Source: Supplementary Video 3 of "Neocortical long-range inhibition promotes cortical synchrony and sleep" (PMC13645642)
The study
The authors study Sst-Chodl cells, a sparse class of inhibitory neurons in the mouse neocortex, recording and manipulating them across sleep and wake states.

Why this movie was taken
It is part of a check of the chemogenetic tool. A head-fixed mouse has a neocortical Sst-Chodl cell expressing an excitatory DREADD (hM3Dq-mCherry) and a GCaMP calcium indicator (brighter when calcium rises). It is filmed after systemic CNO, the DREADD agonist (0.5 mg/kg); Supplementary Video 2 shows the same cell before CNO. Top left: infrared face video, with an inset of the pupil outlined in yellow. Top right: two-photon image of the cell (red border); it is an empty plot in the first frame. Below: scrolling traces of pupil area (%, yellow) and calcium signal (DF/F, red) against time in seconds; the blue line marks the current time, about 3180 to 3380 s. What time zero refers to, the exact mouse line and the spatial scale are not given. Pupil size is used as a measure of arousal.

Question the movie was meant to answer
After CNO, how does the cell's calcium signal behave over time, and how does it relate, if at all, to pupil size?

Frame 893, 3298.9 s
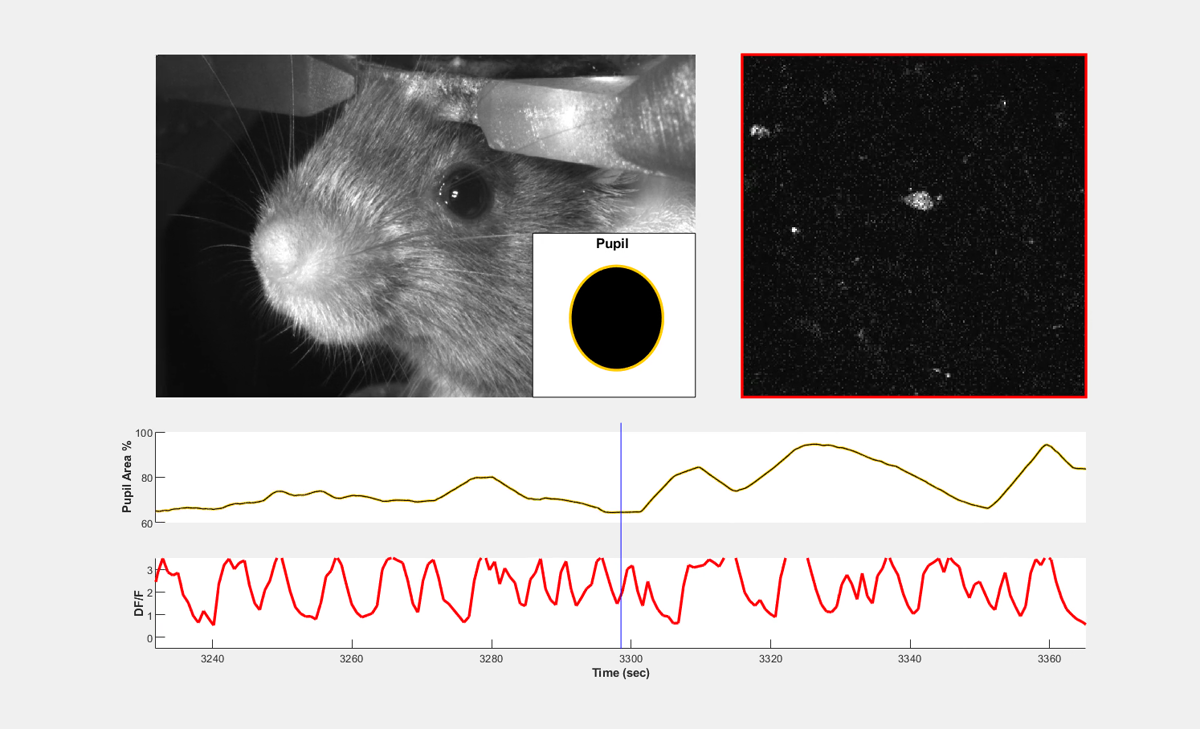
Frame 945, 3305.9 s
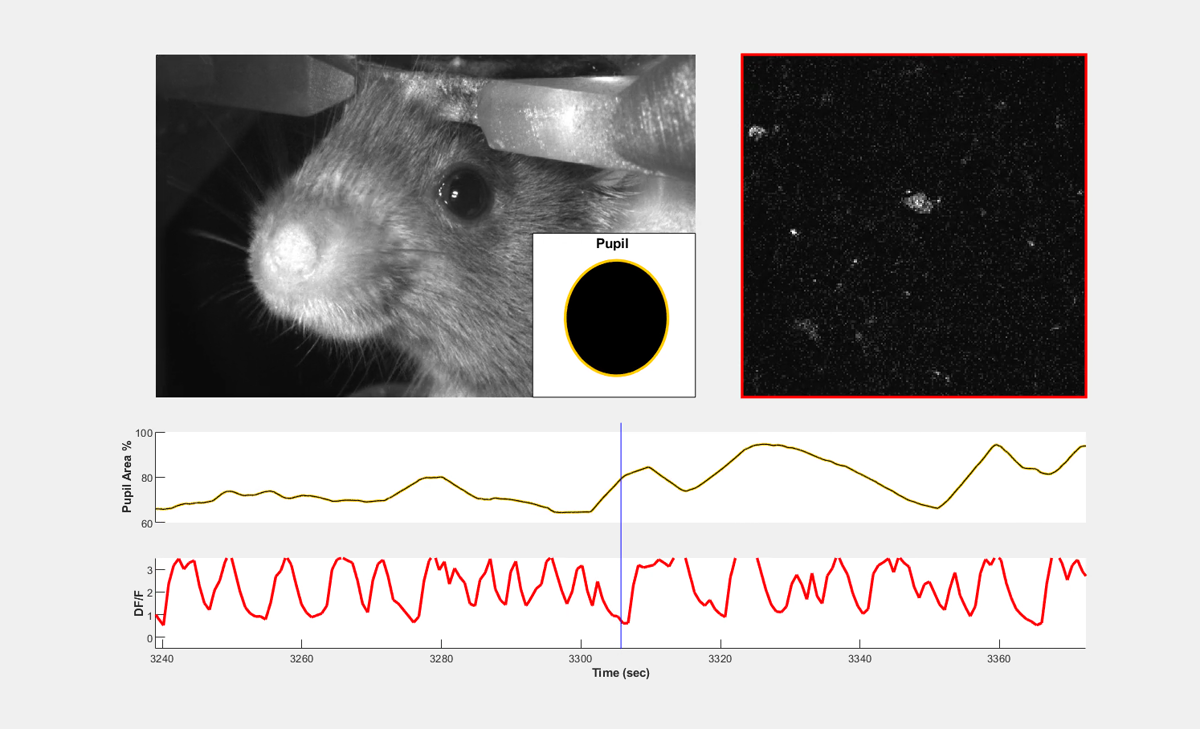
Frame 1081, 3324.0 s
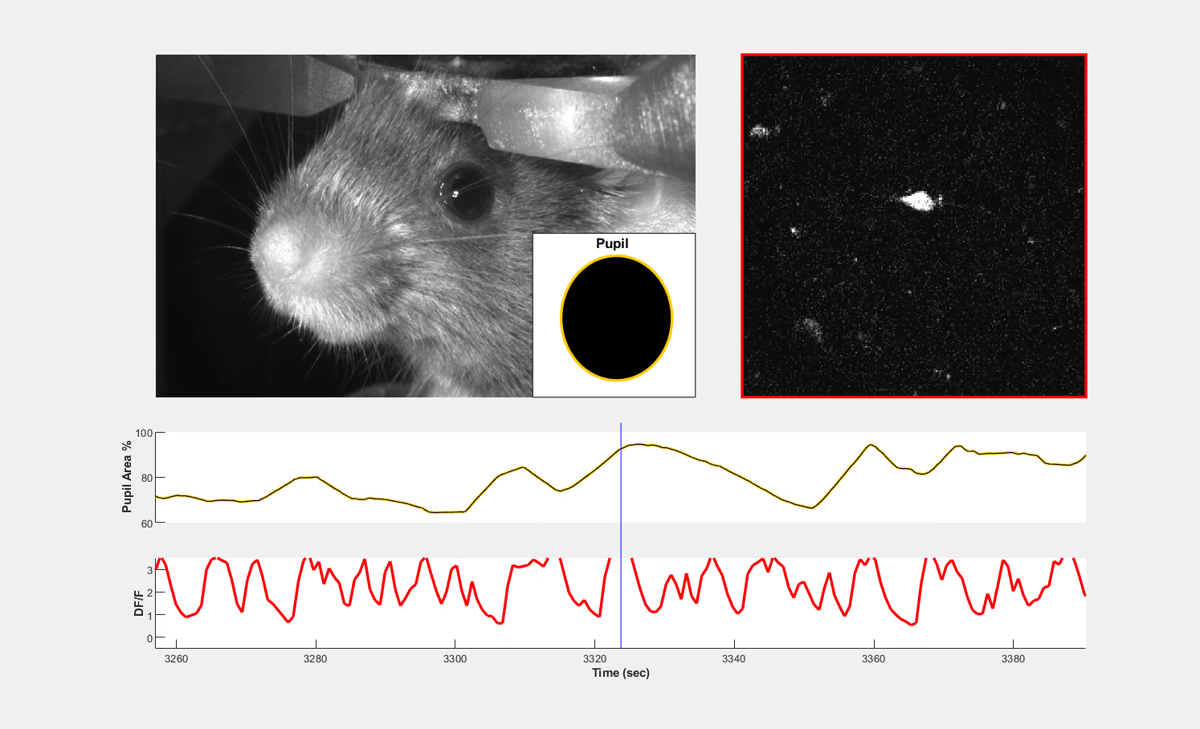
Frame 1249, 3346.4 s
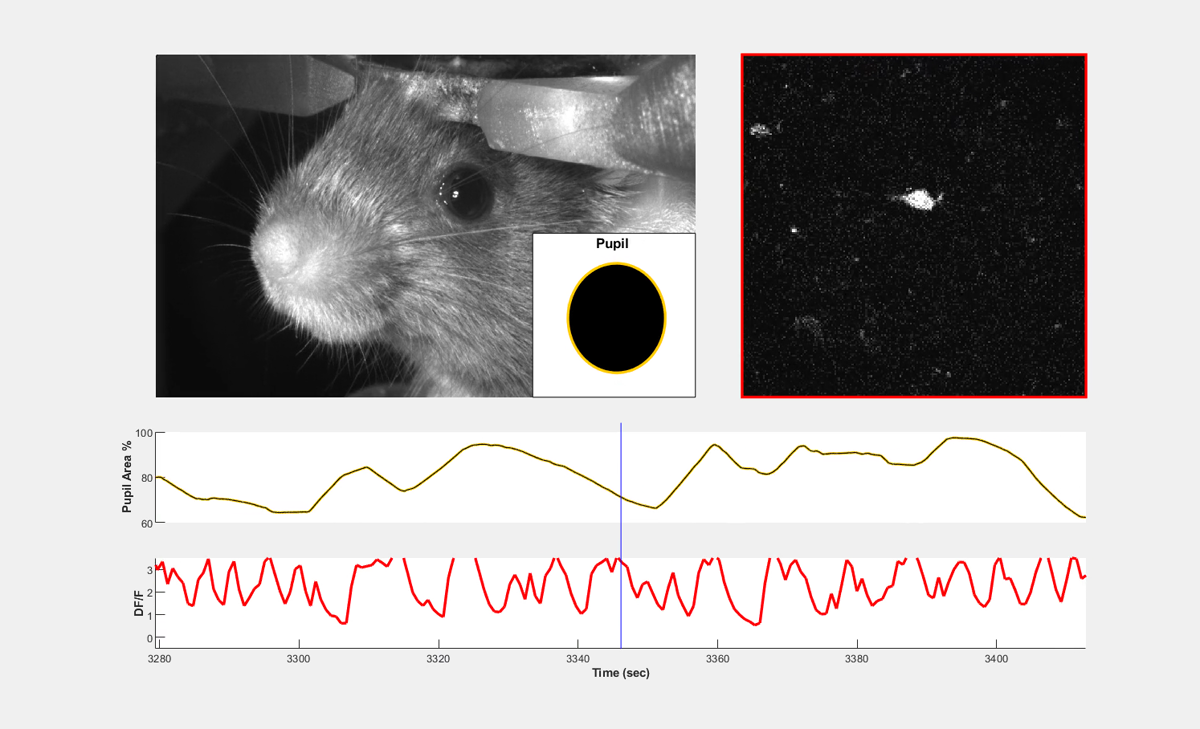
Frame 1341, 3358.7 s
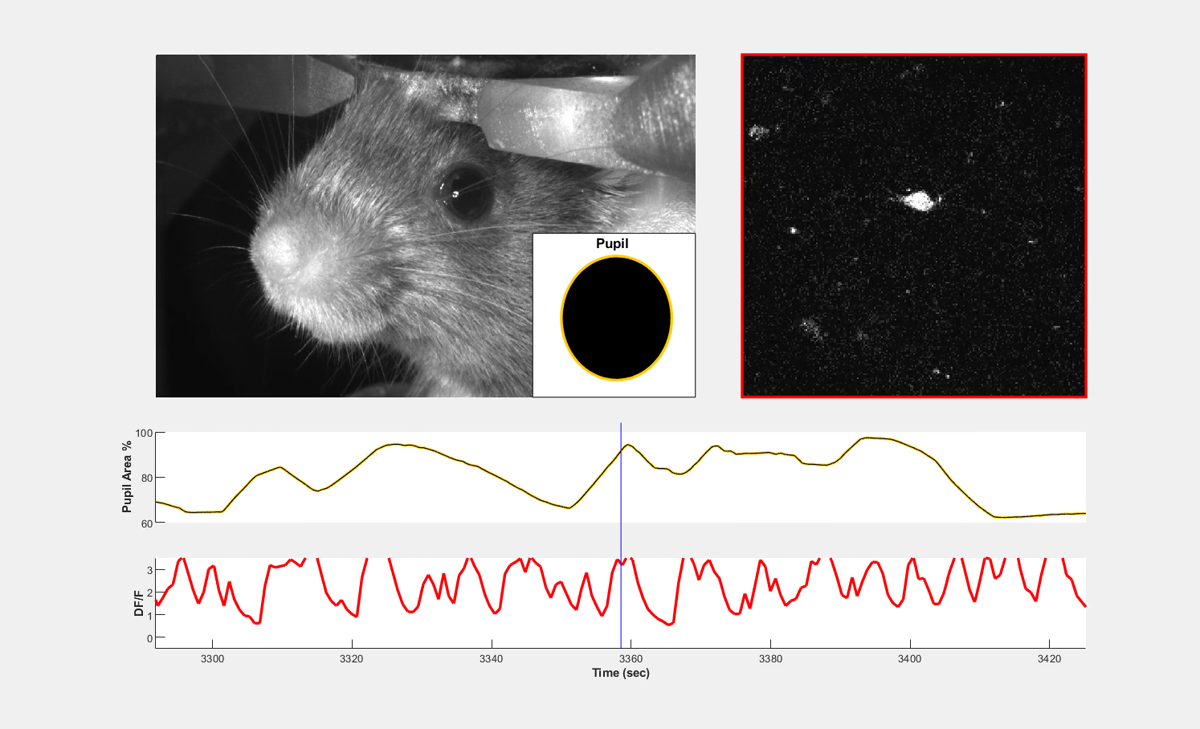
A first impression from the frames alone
In the aroused period, each main pupil peak coincides with or closely follows a large calcium crest, and deep troughs mostly fall early in the dilation. Seen in the traces: main pupil maxima fall near 3279, 3309, 3326, 3360 and 3372 s. Near-limit or off-scale calcium crests occur near 3278-3279, 3308-3315, 3322-3325, 3358-3360 and 3368-3372 s. Before them, DF/F had fallen to about 0.6-1.0 near 3276, 3306, 3320, 3357 and 3366 s, mostly while the pupil was dilating; the 3366 s trough lies just before dilation. Inference: the near-zero level correlation could hide an event-locked sequence, clearance and then a large wave arriving with the pupil peak. If so, CNO may have reshaped arousal coupling rather than abolished it, and the local sign would differ from the pre-CNO activity around constriction. Caution: the cell is high for a large share of the time, its rhythm is about 8 s, there are only five episodes and I chose the alignment after looking.

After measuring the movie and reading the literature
Calcium crests near pupil peaks: suggestive, unproven
In one drug-activated brain cell, a calcium dip and then a large crest came just before or at all five main pupil peaks, slightly more than chance predicts, but smaller and later pupil peaks did not repeat it, so one short recording cannot settle whether it is real.

Two needed tests cannot be run here, the full post-CNO session and other cells, and one that could be run, the pupil peaks the reader did not name, came out against the claim.

Sst-Chodl cells normally fire in drowsiness. Before CNO this cell does so: calcium is inversely coupled to pupil (r -0.66 at -7.5 s; -0.55 with its derivative). After CNO it cycles continuously, about every 11 s with a small pupil and 6 s once aroused. The reader asked whether event timing survives: calcium clears, then a crest arrives by the pupil peak.

The observation is there. From 3270 to 3380 s the pupil has exactly five maxima at any criterion tried. All five have a trough below 1.1 and then calcium of at least 3.2 within 2 s before to 0.5 s after the peak (5 of 5). Four of five troughs lie in dilation.

Is it more than chance? A crest alone is not: the cell is at or above 3 for 35% of aroused time, and shifted peaks meet crests in 54-79% of cases (P 0.059-0.35). The ordered sequence is rarer: 28-44% when shifted, P 0.020-0.048. Corrected for 45 analysis variants, P is 0.014-0.042. Soma fluorescence, which escapes the plot's clipping, gives P 0.005-0.066 for the five, weakening to 0.066-0.24 when a sixth peak is added.

Evidence against: the five unnamed peaks show the sequence in only 1-2 of 5, with mean calcium below chance. No lag up to 15 s correlates with pupil or derivative. Troughs elsewhere rebound to crests just as reliably (4 of 4). Crest-after-peak windows are weak. Power is low for loose timing: 17% at 2 s jitter.

So the timing is seen, in one cell and five main peaks; the cause is untested. I favour coincidence with a frequent rhythm (0.6). If real, one reading is ordinary suppression during dilation partly surviving the drug (0.2): troughs below 1.0 fell in dilation 5 of 8 times, 2.5 expected, P 0.05, but 3 of 4, P 0.18, in the reader's window. Reshaped coupling is less likely (0.15).

The paper says CNO raised activity mostly independently of arousal, with an example and state means from six cells in four mice. I found no pupil-event analysis after CNO there or in searches, but Extended Data Fig. 9's image was unavailable. The state-independence conclusion is not contradicted. Interest is modest until full sessions are tested.

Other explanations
1. Residual native suppression during dilation (about 0.2). For: troughs <1.0 in dilation 5 of 8 v 2.5 expected, P 0.05; mean slope P 0.005-0.10 across variants; pre-CNO r with derivative -0.55. Against: within 3270-3380 s only 3 of 4, P 0.18 (other variants 0.03-0.34); zero-lag r -0.13 to -0.17. Same sign as before CNO, so incomplete override rather than reshaping.
2. CNO-reshaped coupling, a large wave arriving with the pupil peak (about 0.15). For: 5 of 5, family-wise P 0.032. Against: unnamed peaks fail (mean DF/F below null), no level correlation. No drug mechanism was tested.
3. Display clipping near 3.5 (about 0.05): hides the true crest ranking, but soma fluorescence (r 0.988 with the unclipped part) shows the same pattern, so the pattern is not a plotting artefact.
4. Facial motion or brain movement: calcium v nose-region motion max |r| 0.21, global P 0.64; weakly powered, not supported.

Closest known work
Nearest: PMC13645642 (opened; source). Same cell type, drug and recording; reports average state-independence after CNO. Left as new: only a possible event-locked order in 5 main pupil peaks of one cell.
PMC10216262 (opened in passages): SOM cells aligned to pupil dilation onset against time-shifted data; same kind of test, general SOM cells, no DREADD.
PMC11785022 (opened in passages): type-I nNOS cell ablation; delta power falls, pupil size unchanged; no recording of these cells under a DREADD in what I read.
PMC7556878 (abstract passage only): nNOS cells rise with locomotion and were chemogenetically modulated; broader population.
Six searches gave no such alignment.

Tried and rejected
First draft tested crests mainly after the pupil peak and counted crest-first as a failure; that misread the claim and is withdrawn. Also withdrawn: 'none of the other peaks repeats the sequence' (3255.5 s passes the looser draft criterion; 1-2 of 5 pass the strict one). Facial motion, lagged correlation and derivative coupling gave nothing. Trough-in-dilation is suggestive but uncorrected. The first digitising script failed and was rewritten. The power test used the earlier statistics and was not repeated for the ordered one.

